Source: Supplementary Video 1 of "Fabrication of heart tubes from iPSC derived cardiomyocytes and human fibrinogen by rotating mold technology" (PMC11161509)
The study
The authors build tubes of human fibrin containing heart muscle cells (cardiomyocytes) made from human induced pluripotent stem cells, mixed with human foreskin fibroblasts. Fibrinogen and thrombin solutions carrying the cells are dispensed into a spinning mold, where they set into a tube. The authors test how cell concentration, medium and fabrication method affect the tissue.

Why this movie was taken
It belongs to a series of tubes made with different cell concentrations. This one received 25 million cells/mL, about 90% cardiomyocytes and 10% fibroblasts, and is filmed on day 7 of culture. The cardiomyocytes come from the "Ruby" reporter line (MHHi001-A-5), which carries the calcium sensor GCaMP6f (green, brighter when calcium rises) and a red nuclear marker, not shown here. Single panel, living tissue, stereo microscope. The printed clock runs from 00:00 to 05:49 s, probably seconds and hundredths (about 5.5 s), though the format is not explained. Scale bar 500 µm.

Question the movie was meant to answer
Does the calcium signal change over time in this tube, and how is any change distributed across the field?

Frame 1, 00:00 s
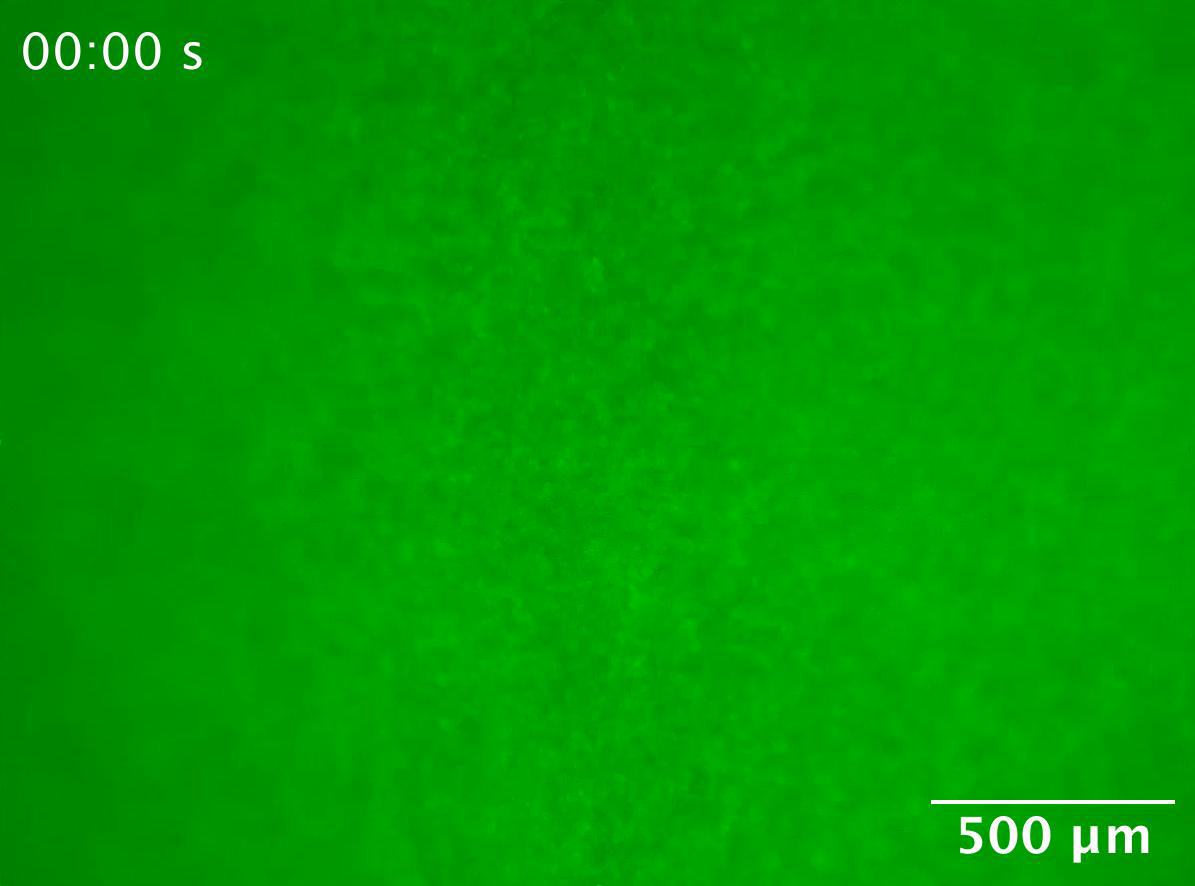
This tube wall is a human fibrin gel populated mostly by iPSC-derived cardiomyocytes, with about one fibroblast in ten cells. The foreskin fibroblasts do not carry the sensor, so the GCaMP6f signal reports cytosolic calcium in the cardiomyocytes only. In such cells generally, an action potential opens L-type calcium channels, the entering calcium triggers release from the sarcoplasmic reticulum through ryanodine receptors, and the rise drives contraction until SERCA and the sodium-calcium exchanger clear it. Immature cardiomyocytes often pace themselves, and gap junctions can pass excitation from cell to cell. The movie therefore asks whether, after seven days, cells seeded at 25 million/mL cycle their calcium, and whether they do so together, as a travelling wave, or in separate patches.

At the start, sensor signal fills the whole field, more than 2 mm across, as a dense fine mottle without large cell-free gaps, so the cardiomyocytes are spread throughout this stretch of wall. No sharp bright front or isolated active cluster stands out. The dimmer, blurrier flank probably reflects the wall curving out of focus rather than lower calcium. GCaMP6f also fluoresces at resting calcium, so one frame cannot tell whether the tissue is at rest or partway through a transient.

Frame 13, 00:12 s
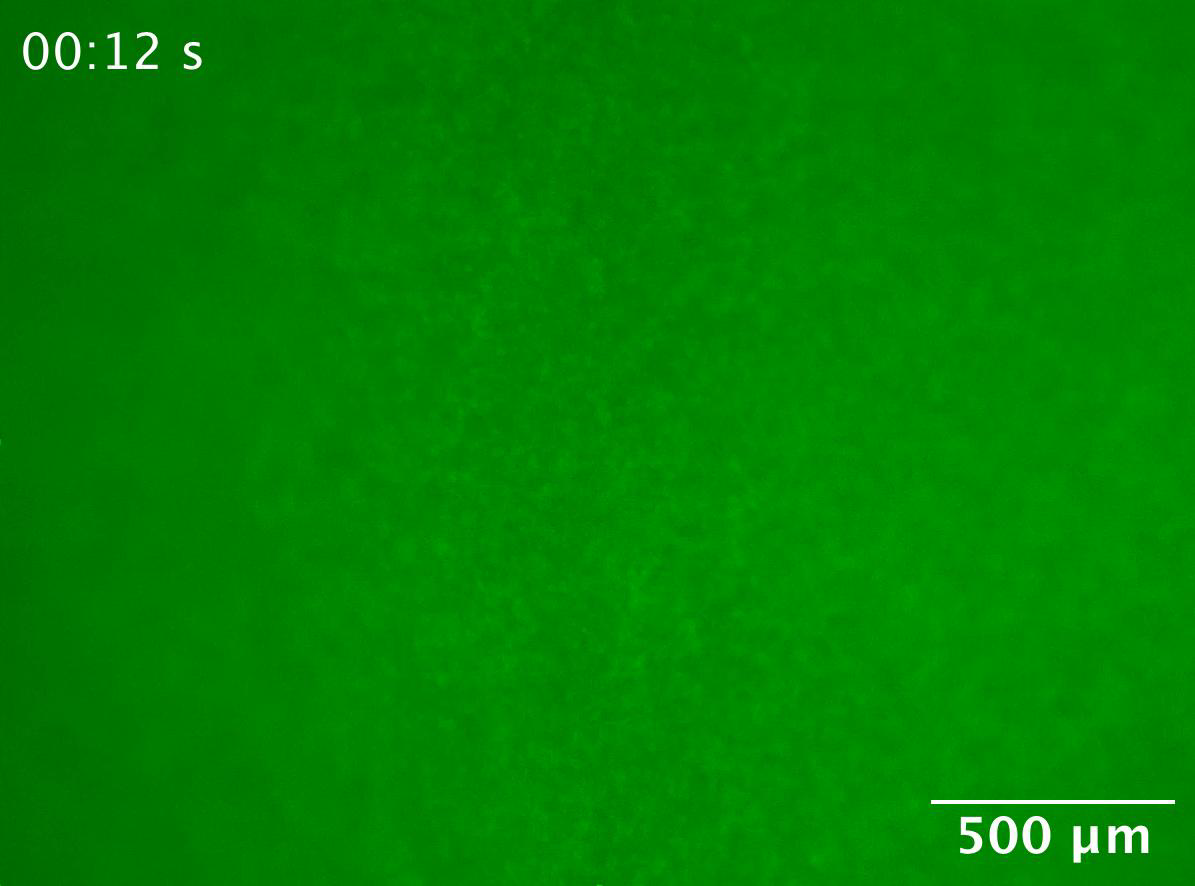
The cardiomyocytes are lowering their cytosolic calcium, which suggests that the opening frame caught them partway through a transient rather than at rest. GCaMP6f signal falls by about 15% across the entire field within about 0.2 s (if the clock counts sixtieths), while the fine mottle stays largely in place, so the cells have dimmed rather than moved out of view. SERCA pumping calcium back into the sarcoplasmic reticulum, helped by sodium-calcium exchange, is the probable cause. The sensor lags too: purified GCaMP6f loses its calcium signal with a half-time of about 60 ms at 37 °C and 290 ms at 20 °C (PMC5138832), so the true calcium fall may be faster still.

The in-focus wall and its blurred flank dim together, with no retreating boundary and no patch left bright, which argues against independently timed clusters and fits electrical coupling. It does not exclude a wave, because conduction at several centimetres per second would cross 2.4 mm in tens of milliseconds. A fluctuation in illumination could also dim everything at once; a repeated rise and fall would argue against that.

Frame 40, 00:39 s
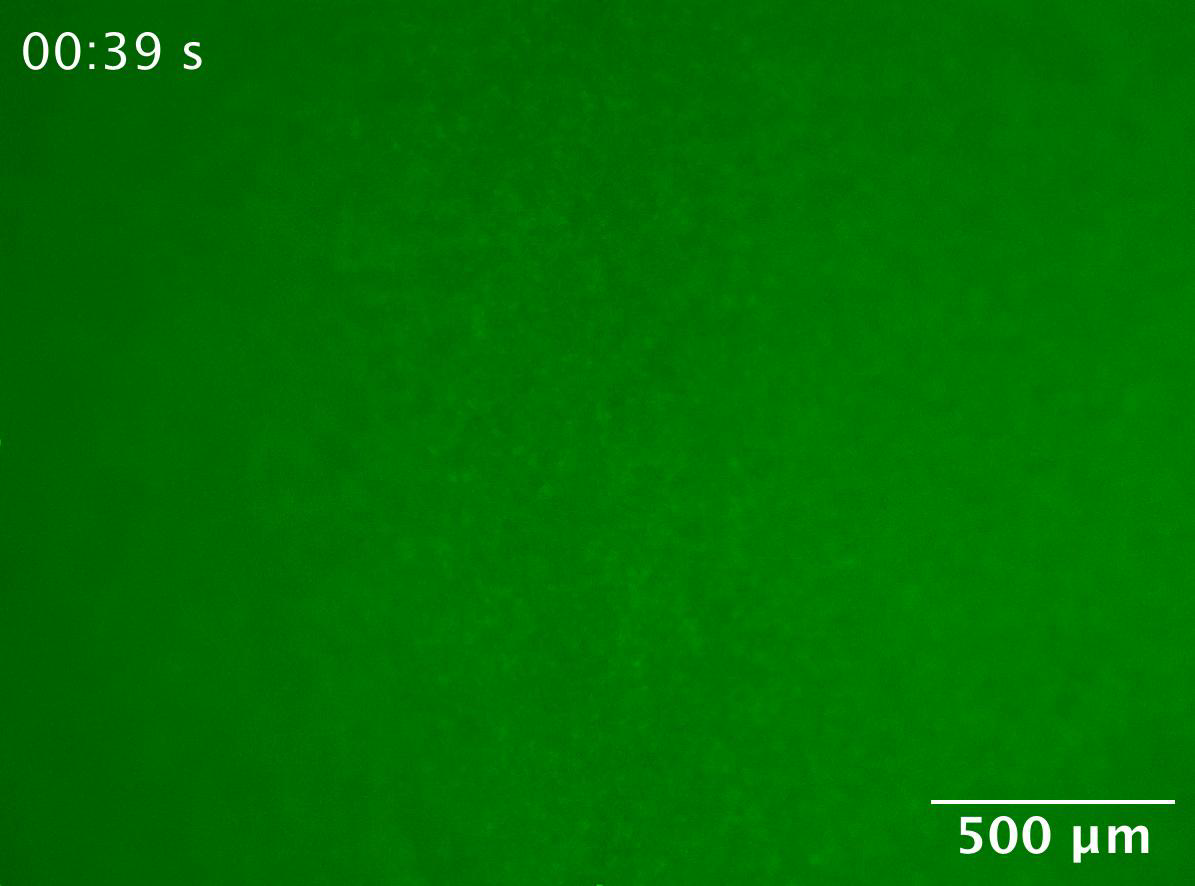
The cardiomyocytes are still clearing calcium, and no new release has begun. GCaMP6f signal drops by about another 13% across the whole wall over 0.45 s (sixtieths assumed), and each successive camera image loses less than the one before. It remains well above darkness, which probably combines the sensor's resting fluorescence with out-of-focus light, so I cannot yet say that calcium has reached its diastolic level.

A decay that keeps slowing for more than half a second fits a calcium transient in iPSC-derived cardiomyocytes, whose immature sarcoplasmic reticulum often clears calcium slowly: SERCA and sodium-calcium exchange work more slowly as free calcium falls. GCaMP6f unbinding also stretches the tail. The progressive fall makes brief lamp flicker less likely, although illumination drift or bleaching needs a later recovery to be excluded.

No patch re-brightens and no boundary sweeps through, so the cells remain in a shared declining phase. The mottle fades without a coordinated shift of even half a micrometre, so no mechanical relaxation can be read here.

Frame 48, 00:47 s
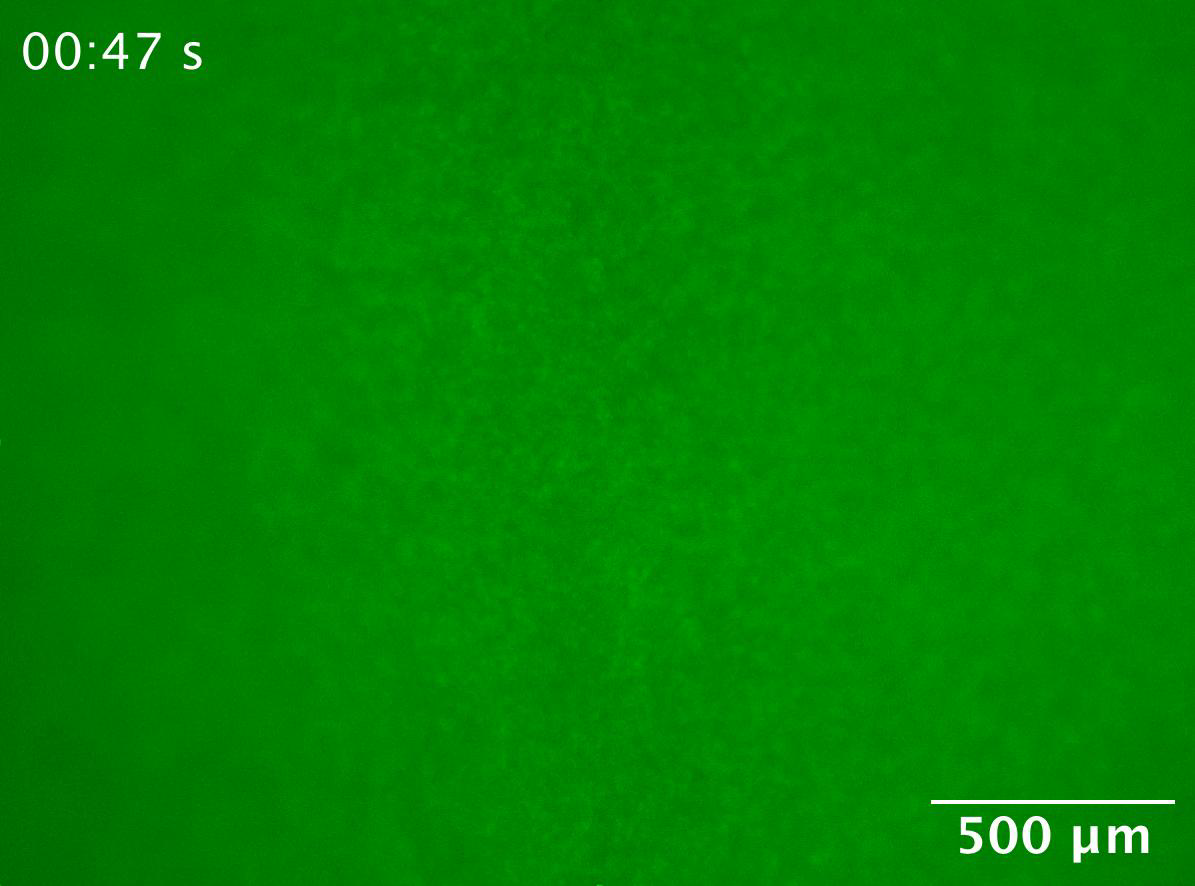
The cardiomyocytes have ended their decline and released calcium again, so this wall probably cycles its calcium. GCaMP6f signal rises across the whole field from one camera image to the next, a refresh of about 0.14 s (sixtieths assumed), after a fall that lasted more than 0.6 s. That asymmetry fits L-type calcium entry triggering rapid release through ryanodine receptors, followed by slower pumping back. Whether this is the peak is not yet clear.

The mottle strengthens in place, so the same cells have brightened. Their recovery rules out bleaching as the sole cause of the earlier dimming; a brief change in illumination becomes less likely but needs a repeat to exclude.

No patch stays silent, but the cells do not start equally. Relative to the trough, the blurred flank has gained about 20%, most toward one end of it, while the far edge opposite has gained about 10%, with a smooth gradient between. A lamp change would scale all regions alike. Excitation that reaches the flank slightly earlier and spreads through gap junctions would give this pattern, though a larger response at the flank could also do so. The camera is too slow to film a front, and whether the cells pace themselves cannot be read here.

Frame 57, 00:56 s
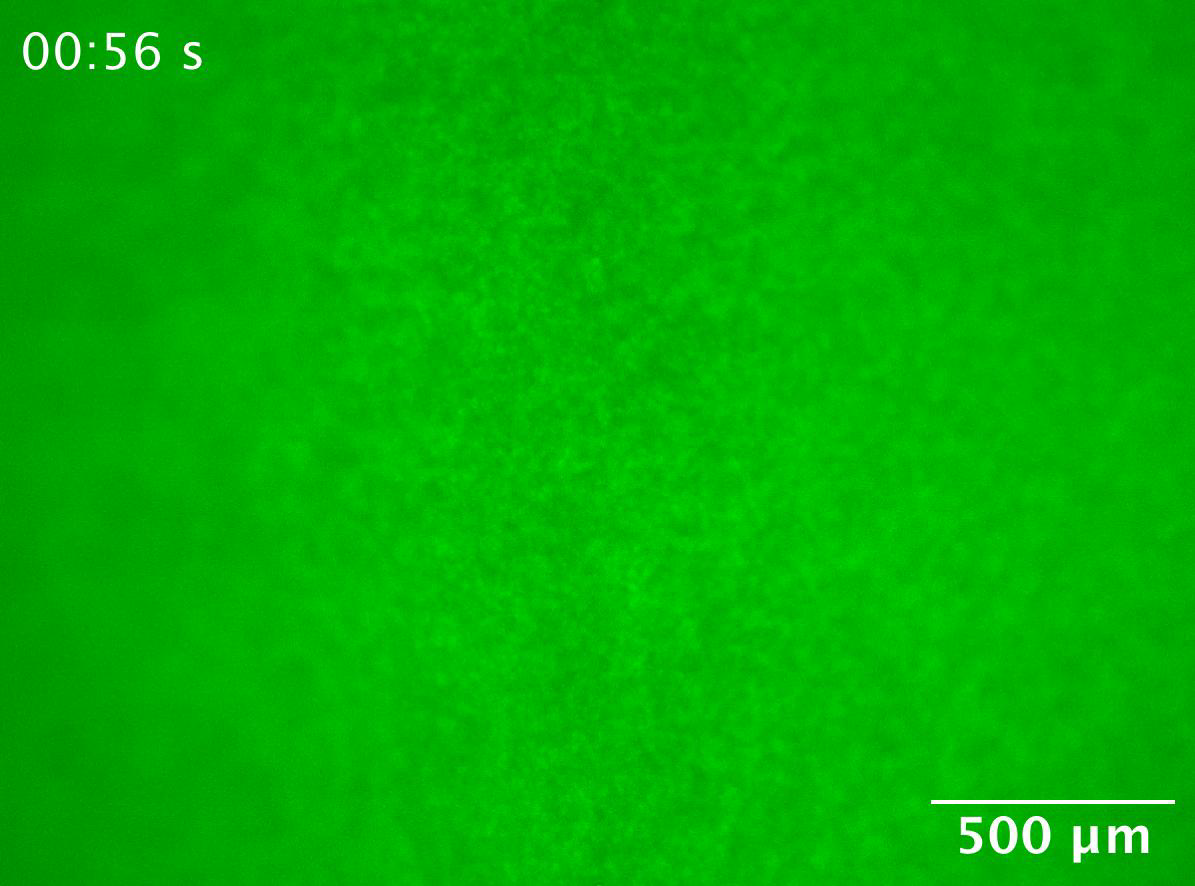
The cardiomyocytes are still in the upstroke of the calcium transient. GCaMP6f signal climbs by about a third across the whole wall in the next camera image, about 0.14 s later (sixtieths assumed), so the image at 00:47 caught only the foot of the rise. Release through ryanodine receptors probably still outpaces SERCA and sodium-calcium exchange; slow release in immature cells, GCaMP6f binding kinetics and small timing differences between cells could all stretch the rise. The peak is not yet established.

This second gain is nearly even, about 30–36% everywhere, whereas the first was about twice as large at the flank as at the opposite edge. The cells that lagged at the foot are therefore now rising almost as steeply as the leaders. A short delay between regions predicts that evening-out; a larger response confined to the flank would have kept the same imbalance. The flank probably leads by a small fraction of the rise, as when excitation travels through coupled cells. No silent patch remains. The mottle stays in place, so I see no contraction yet.

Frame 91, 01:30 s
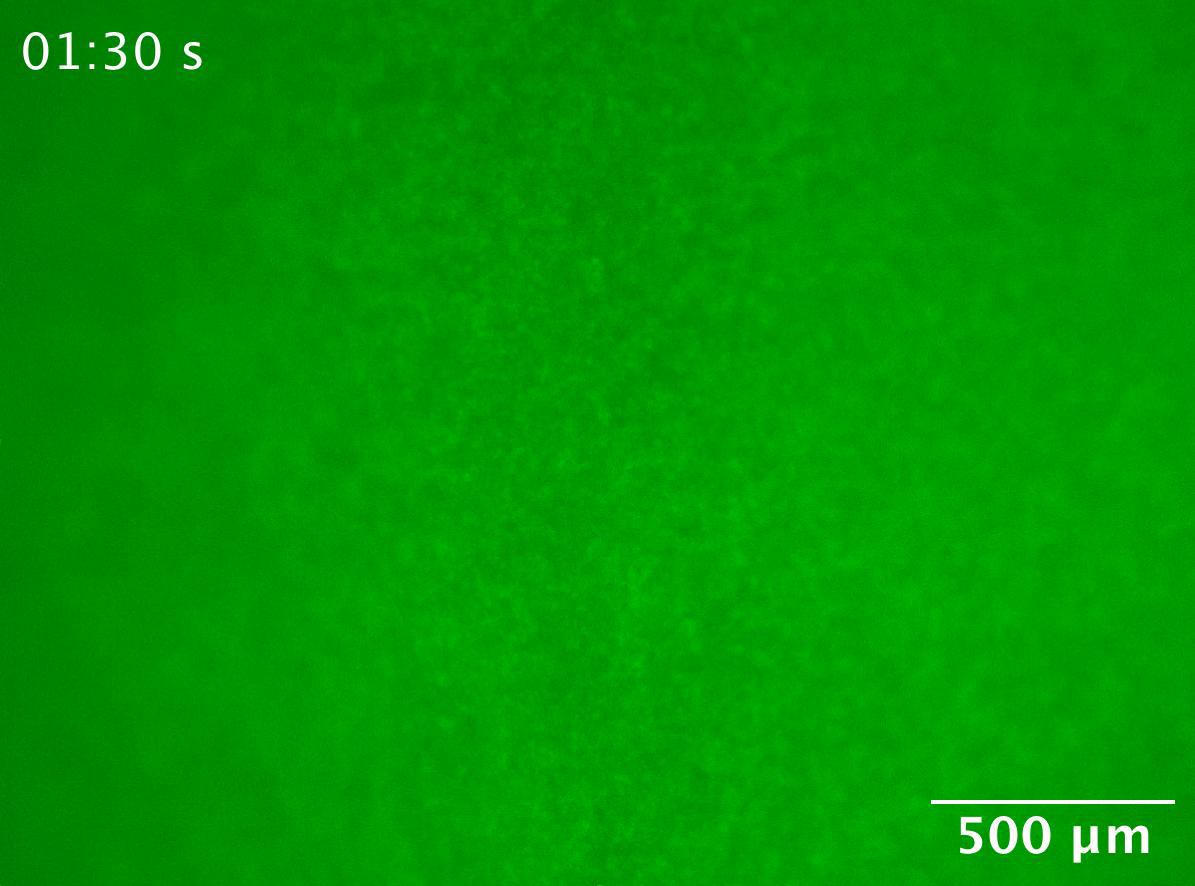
The cardiomyocytes pass their calcium peak and begin clearing it again, so this wall has now shown a fall, a rise and a second fall. GCaMP6f signal makes one further, smaller gain to its maximum at about 01:05, then falls across the whole field, by about 22% by 01:30. SERCA and sodium-calcium exchange have probably overtaken release. The repeat makes real calcium cycling more likely than a lamp fluctuation.

The clock's second field rolls over at 60 here, which supports reading it as sixtieths of a second. On that reading the maximum comes about 0.3 s after the foot of the rise. The gains shrank from the steep image at 00:56 to this one, as expected when release wanes and removal catches up.

The flank and the wall beside it lose about 23% from the maximum, the opposite edge about 19%. The cells that led the rise are thus further along in the fall, which suits a slightly earlier local cycle, although a larger share of steady background light at the opposite edge would shrink its percentage too. No patch stays bright, which still fits coupling.

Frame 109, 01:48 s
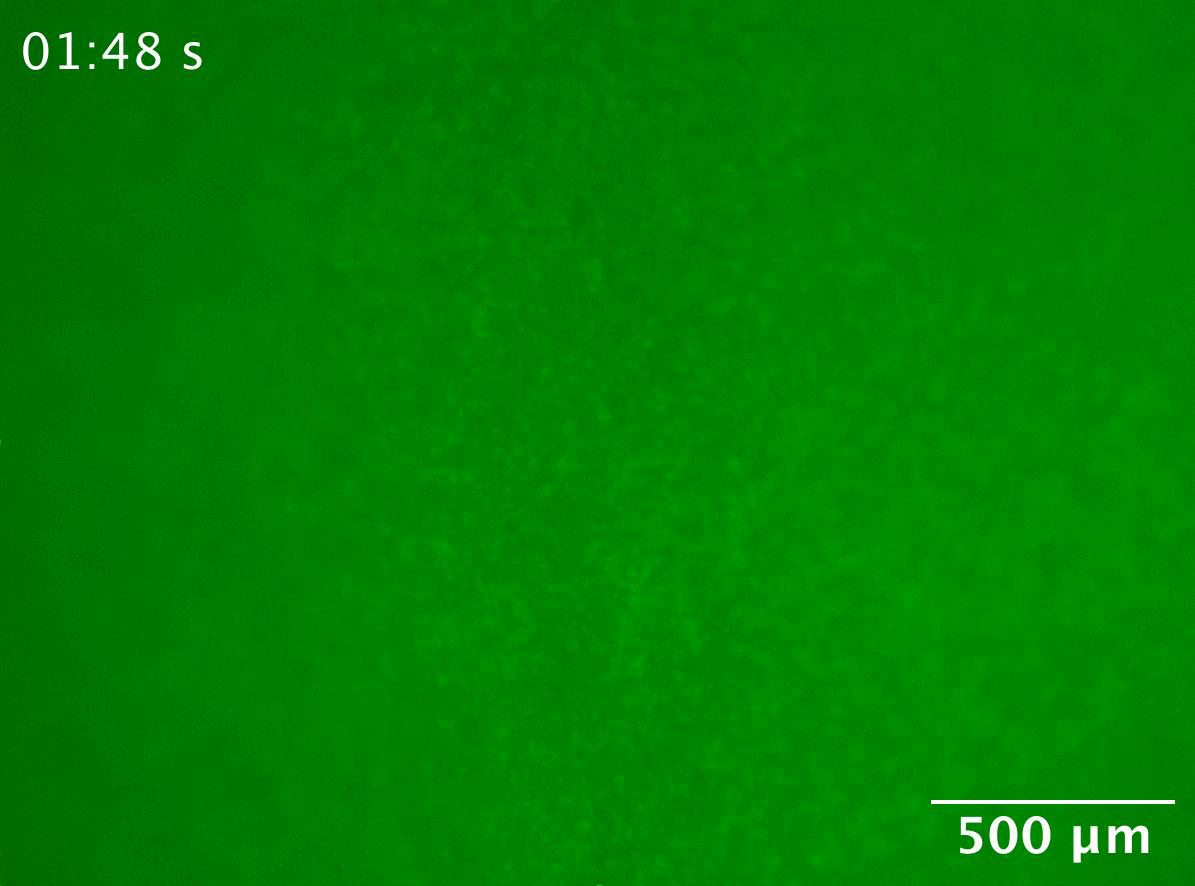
The cardiomyocytes keep clearing calcium through this interval, and no new release interrupts them. GCaMP6f signal falls across the whole wall in two camera images, by 8% and then 7%, and is lowest at 01:48. Each loss is smaller than the one before, so removal is slowing, but the diastolic level may not yet be reached.

The decline has now run about 0.7 s from its maximum (sixtieths assumed), roughly twice the rise. Release faster than removal is therefore the natural reading, with SERCA, sodium-calcium exchange and slow sensor unbinding probably setting the tail. Trough to trough is at least about 1 s, so the cycle rate is probably no faster than 60 per minute.

The flank and adjacent wall again lose a slightly larger share than the opposite edge, but no patch lags behind brightly, in keeping with coupled cells. Individual bright specks hold position, so calcium falls without visible tissue movement.

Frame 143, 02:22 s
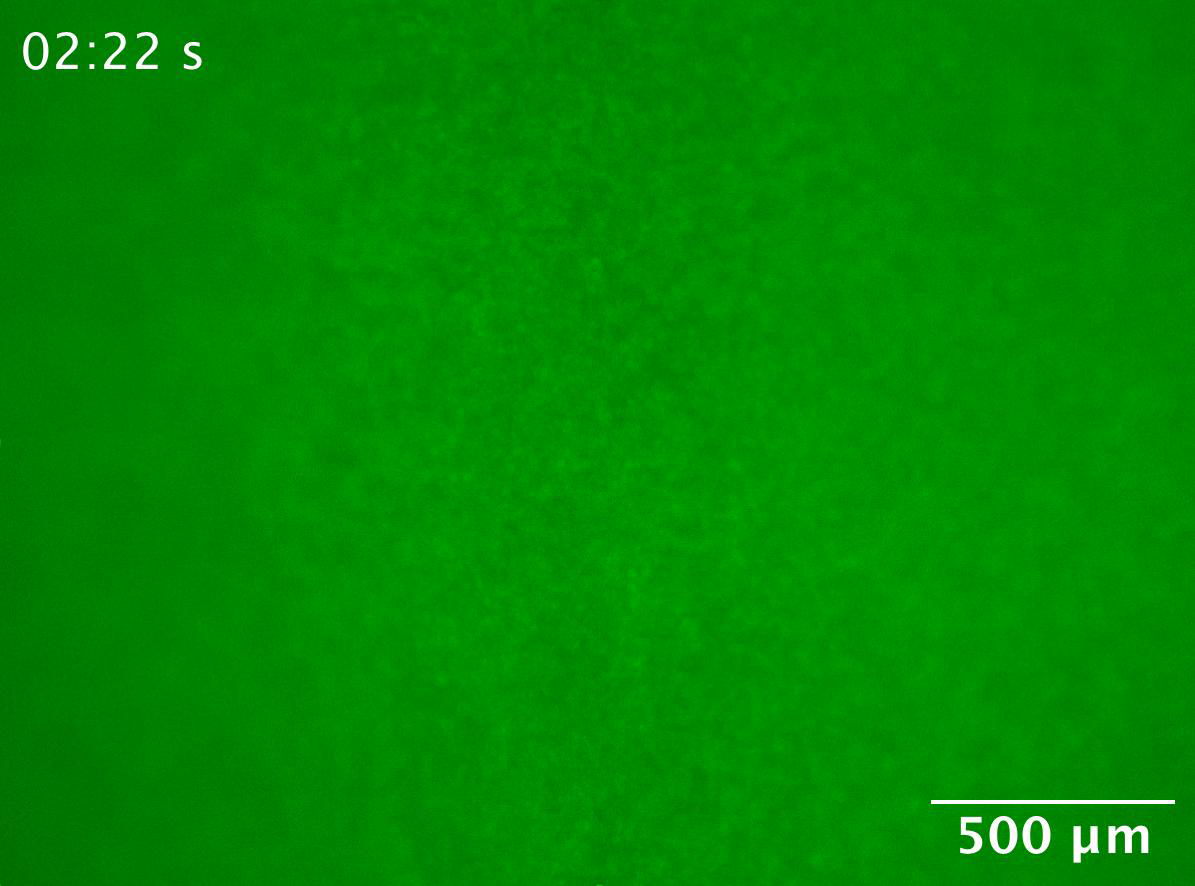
The cardiomyocytes finish clearing calcium and fire a second time, which makes repeated cycling much more likely. GCaMP6f signal falls across the wall to its minimum, first seen at 02:14, then jumps everywhere in one camera refresh of about 0.14 s (sixtieths assumed). The decline lasted about 1.15 s from its peak, confirming that removal is slower than release. The two upstrokes are about 1.6 s apart, so this single interval gives roughly 38 cycles per minute. The movie cannot show whether the cells pace themselves.

The upstroke again starts unevenly: the flank and the wall beside it gain about 25–29% over the trough, the opposite edge about 15%. The opposite edge also has similar brightness at 01:48 and 02:22, while the flank and adjacent wall are dimmer during the fall and brighter during the rise. A larger swing in step would not produce that, so these cells lead slightly in phase. A short activation delay across coupled tissue is the likely cause, though no moving front is resolved. The mottle stays in place, so contraction remains unproven.

